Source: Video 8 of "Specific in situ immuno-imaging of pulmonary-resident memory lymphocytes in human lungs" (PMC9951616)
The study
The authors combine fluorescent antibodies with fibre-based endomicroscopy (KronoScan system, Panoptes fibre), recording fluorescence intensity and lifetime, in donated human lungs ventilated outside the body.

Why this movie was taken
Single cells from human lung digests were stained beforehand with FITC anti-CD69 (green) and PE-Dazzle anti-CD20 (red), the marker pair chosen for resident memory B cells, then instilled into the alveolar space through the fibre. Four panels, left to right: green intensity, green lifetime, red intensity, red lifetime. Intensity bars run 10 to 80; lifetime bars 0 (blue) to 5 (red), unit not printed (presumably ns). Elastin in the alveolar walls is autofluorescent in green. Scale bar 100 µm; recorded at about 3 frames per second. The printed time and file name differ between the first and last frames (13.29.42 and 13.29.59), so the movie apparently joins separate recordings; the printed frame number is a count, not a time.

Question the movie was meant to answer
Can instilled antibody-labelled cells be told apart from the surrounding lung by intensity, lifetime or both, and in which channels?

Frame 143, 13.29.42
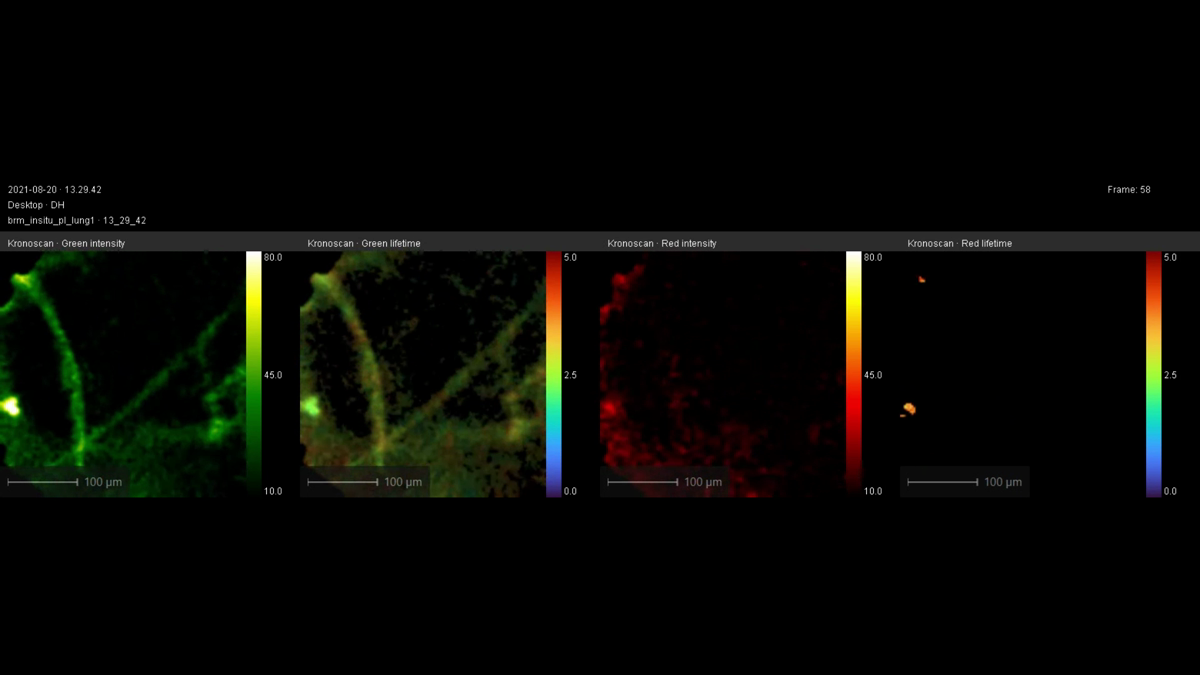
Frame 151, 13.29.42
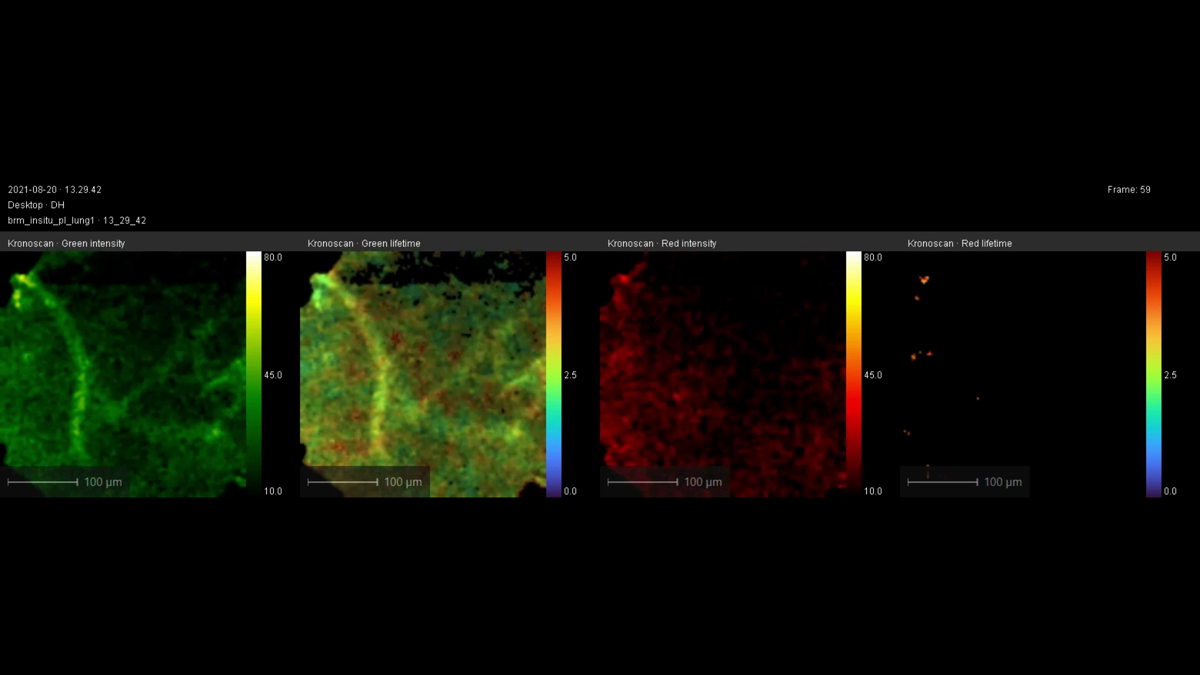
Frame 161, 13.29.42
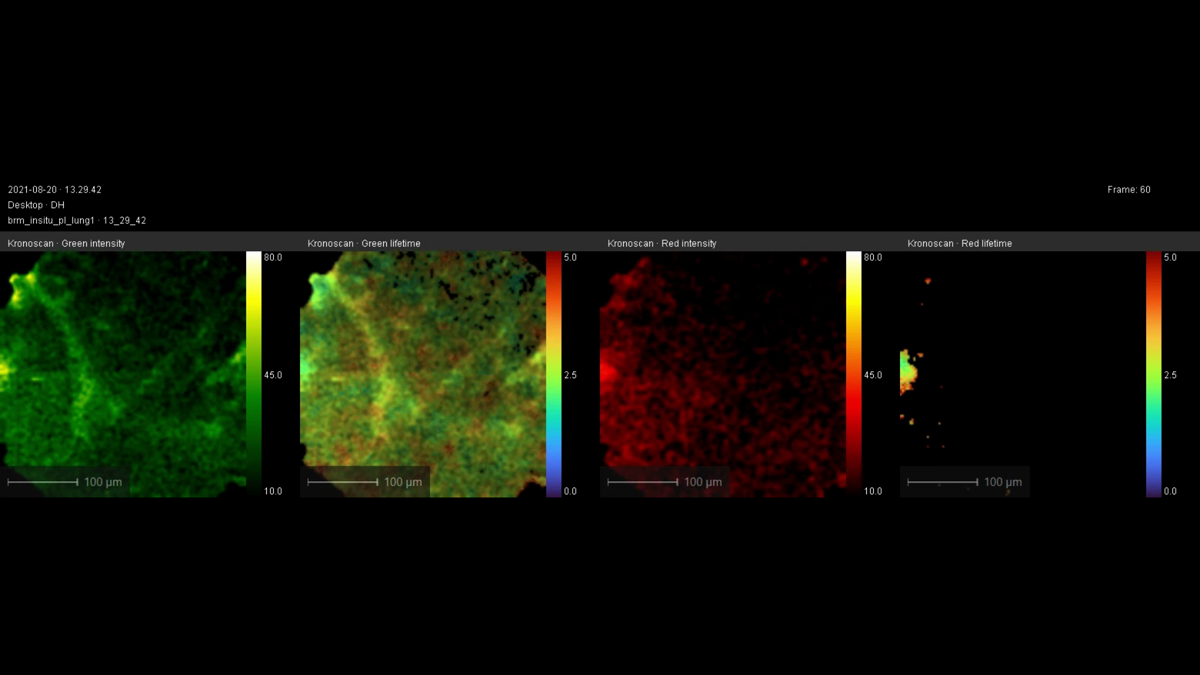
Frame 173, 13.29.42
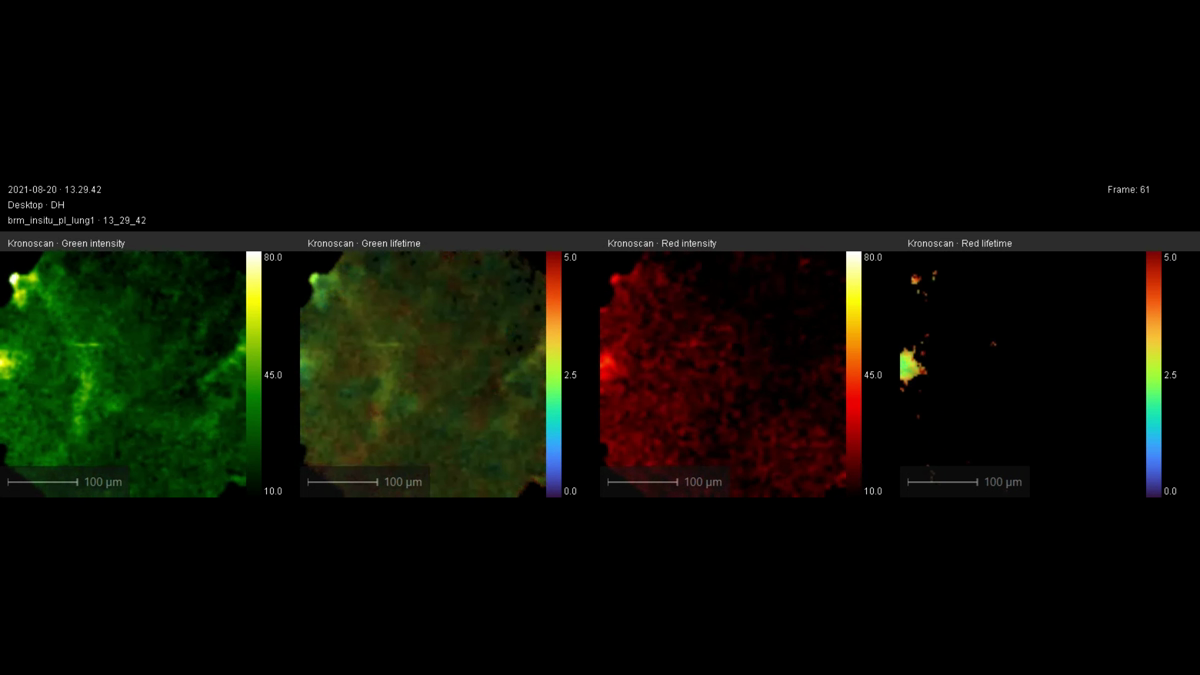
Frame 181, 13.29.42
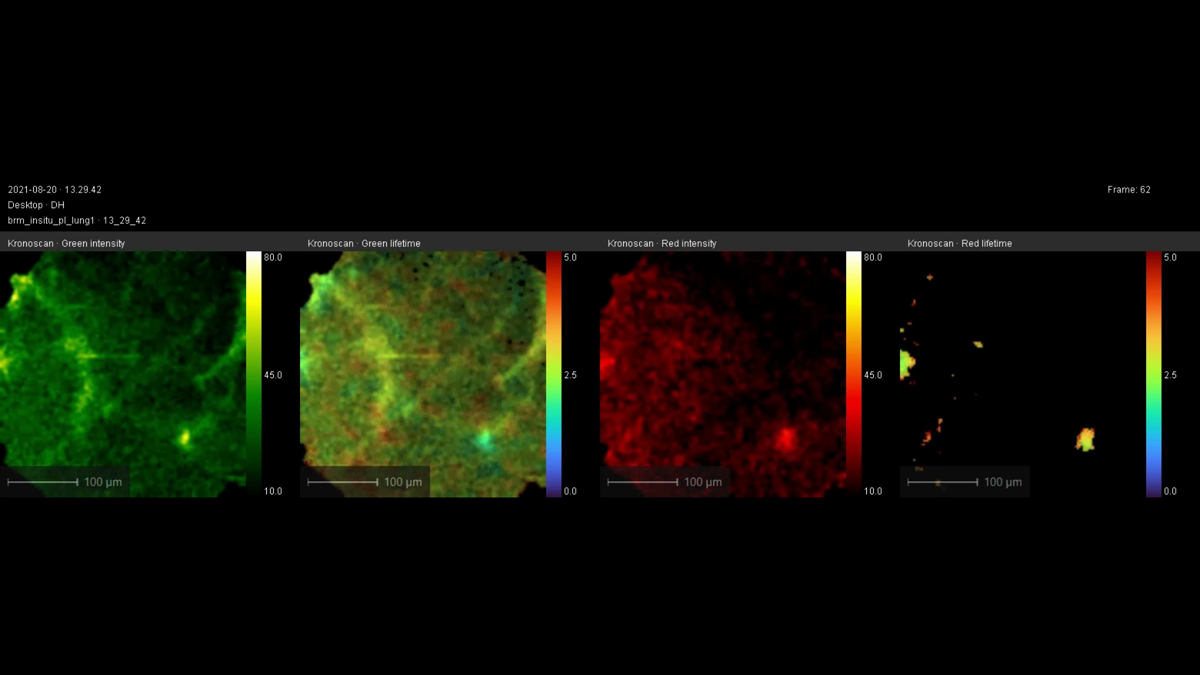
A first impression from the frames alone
The main candidate is absent before the haze and present about three acquired frames after it starts, so the haze may mark cell delivery. Seen: the node and long strand keep nearly the same position through counts 51 to 62, so this is roughly the same field. Before the haze (counts 51 to 58) the later candidate site has only faint septa. A FITC-bright elongated junction some 45 µm away has an elastin-like lifetime and no clear PE-Dazzle lifetime. Haze switches on partway through the scan at count 59, and by count 62 a compact object with short FITC lifetime and strong PE-Dazzle signal is there and stays. Over the next few seconds its PE-Dazzle lifetime falls from about 3 to 2.3. Inference: this is the nearest thing in the movie to a before/after control and would fit instillation fluid bringing cells that settle into focus on a septum. A change of focal plane at count 59 that revealed an existing object is the main rival.

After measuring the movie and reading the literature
Labelled object appears after haze, cause untested
One bright double-labelled object really does appear at a previously empty spot in a human lung about a second after a haze covers the view, but tissue shifted at the same time and weaker two-colour objects were already there, so the movie cannot show that the haze was cells arriving.

Missing first: there is no instillation log and no carrier-only or unstained-cell recording, so cause cannot be tested from this paper's files.

The observation holds, for one object at one site. In 0 of 18 acquired frames before file frame 181 is there any red-lifetime pixel there, and green lifetime is tissue-like. At frame 181 an object appears with red about 32 and green lifetime 2.1, and it persists. The haze starts partway through the scan three frames, about a second, earlier. The claimed fall in red lifetime is one frame at 3.22 followed by fluctuation around 2.40.

Whether the haze is cell delivery cannot be told. Against it: Methods put imaging five minutes after instillation. The object does not come with the haze front; the haze is level between frames 173 and 181, while the right side of the field changes (correlation 0.71, then 0.93-0.95). Before and after therefore differ in tissue position too. An earlier partial haze at count 45 and banding at count 46 brought nothing to the site.

For it, and against my preferred reading: two pre-haze objects carry red signal, but neither of the two has the candidate's signature. Their red/green ratio is 0.23-0.39 and red lifetime 3.5-3.9, against 0.43-0.61 and mostly 2.3-2.6 for the candidate, and they overlap the bright tissue node. They may be single-labelled cells or autofluorescent material. A stronger left-edge red object appears one frame after haze onset, and red objects become more frequent: 6 detections in 15 frames before, 1 to 8 in each frame from count 60 among those listed. Haze lifting weak red over the display threshold, and the changing field, could also do this.

The haze itself is ambiguous. Its lifetime matches tissue and not labelled cells. The strand keeps its width in the first haze frame, which suggests a veil, then widens, which suggests defocus. Known fluid arrival in Video 9 is much stronger, in another lung with free antibody. Only one streak, in frame 203, stands clear of the pre-haze range.

The source paper prints what appears to be the same object as its double-positive cell in Figure 5E, without discussing haze or timing. Visible cell number varying with probe movement is noted for labelled cells in rat lung, and imaging during delivery with such a fibre is published.

Conclusion: a real appearance, most probably already instilled material moved or brought into view (75%), with delivery at the haze still possible (15%). As a delivery control it is weak.

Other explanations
1. Haze = delivery of the cells (15%). FOR: 0 of 18 frames before, present after; strong left-edge red object one frame after onset; more red objects afterwards. Video 9 shows fluid arrival as a fast rise. AGAINST: 5 min delay in Methods (clips could still have been taken during a later instillation); haze far weaker than Video 9 (green 12 to 84, red 10 to 24, against 11 to 22 and 10 to 14; other lung, agent, dose and display, so indicative only); tissue changed as well.
2. Focal-plane or tissue-contact change (about 35% for the object, inside the 75%; about 50% for the haze). FOR: strand net contrast falls from 20-24 to 12-20 below the onset row; strand width 10-12 then 13-15 px; airspace lifetime 2.58-2.81 in the haze like the tissue (2.60-2.67 before) and not 2.0 (cell) or 2.91 (Video 9 fluid). AGAINST: strand still 11 px in the first haze frame; sharpness on the right does not fall (0.14 to 0.14-0.17); object three frames late.
3. Fluid moving already instilled cells (about 40% for the object, inside the 75%; about 40% for the haze). FOR: veil over airspaces, thin streaks in 161, 173, 181 and a red-positive streak in 203 (streak score 24.0), dark areas reopening at 241-263. AGAINST: only frame 203 exceeds the pre-haze range (up to 14.4); no short-lifetime green in the veil.
4. Autofluorescent cell or debris (10%). Green 2.0 and red 2.4 resemble the Video 7 cell (1.86, 2.07) and not the node; but Video 12's printed cell frames read red 3.2-4.1 and green 2.4-2.7, so lifetime alone does not settle identity. Width 16-24 px (about 23-34 um, partly smoothing) is large for one lymphocyte.
5. Artefact of splice or scaling (<3%): fixed scale, and the recording join is later, by frame 400.

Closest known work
PMC9951616 (source, opened): nearest. Same object shown as a double-positive cell after instillation, and rapid rise described for antibody fluid. Left as new: only the timing of one object at one site, with no proven cause.
PMC7485201 (opened, passages): same kind of delivery-and-imaging fibre in ventilated human lung, video throughout instillation, signal within 60 s. Differs: bacterial probe, wide-field, no cells, no lifetime.
PMC5244404 (opened, passages): labelled stem cells given to rat lung appear as bright spots and the detected number per frame varies as the probe moves. Differs: species, cells, no lifetime.
PMC6363193 (abstract only): dual-colour lifetime endomicroscope with labelled bacteria.

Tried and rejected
My first draft took the two pre-haze objects as labelled cells and called the delivery reading unsupported; red/green ratio and red lifetime do not bear that out, so this is weakened to 'cannot tell'. Haze lifetime as a dye test: tissue-like, cannot exclude dilute dye. Strand width and sharpness as focus tests: mixed. Band score: 4.76 in Video 9, 0.71 at count 46, 0.27 at count 59, but clear later frames reach 0.6-0.8 from anatomy, so not diagnostic. First streak score was dominated by the node and dropped; the second supports only frame 203. First decoding of other movies used wrong rows, redone (partly truncated; Video 9 completed; Video 12 values partly cut off).

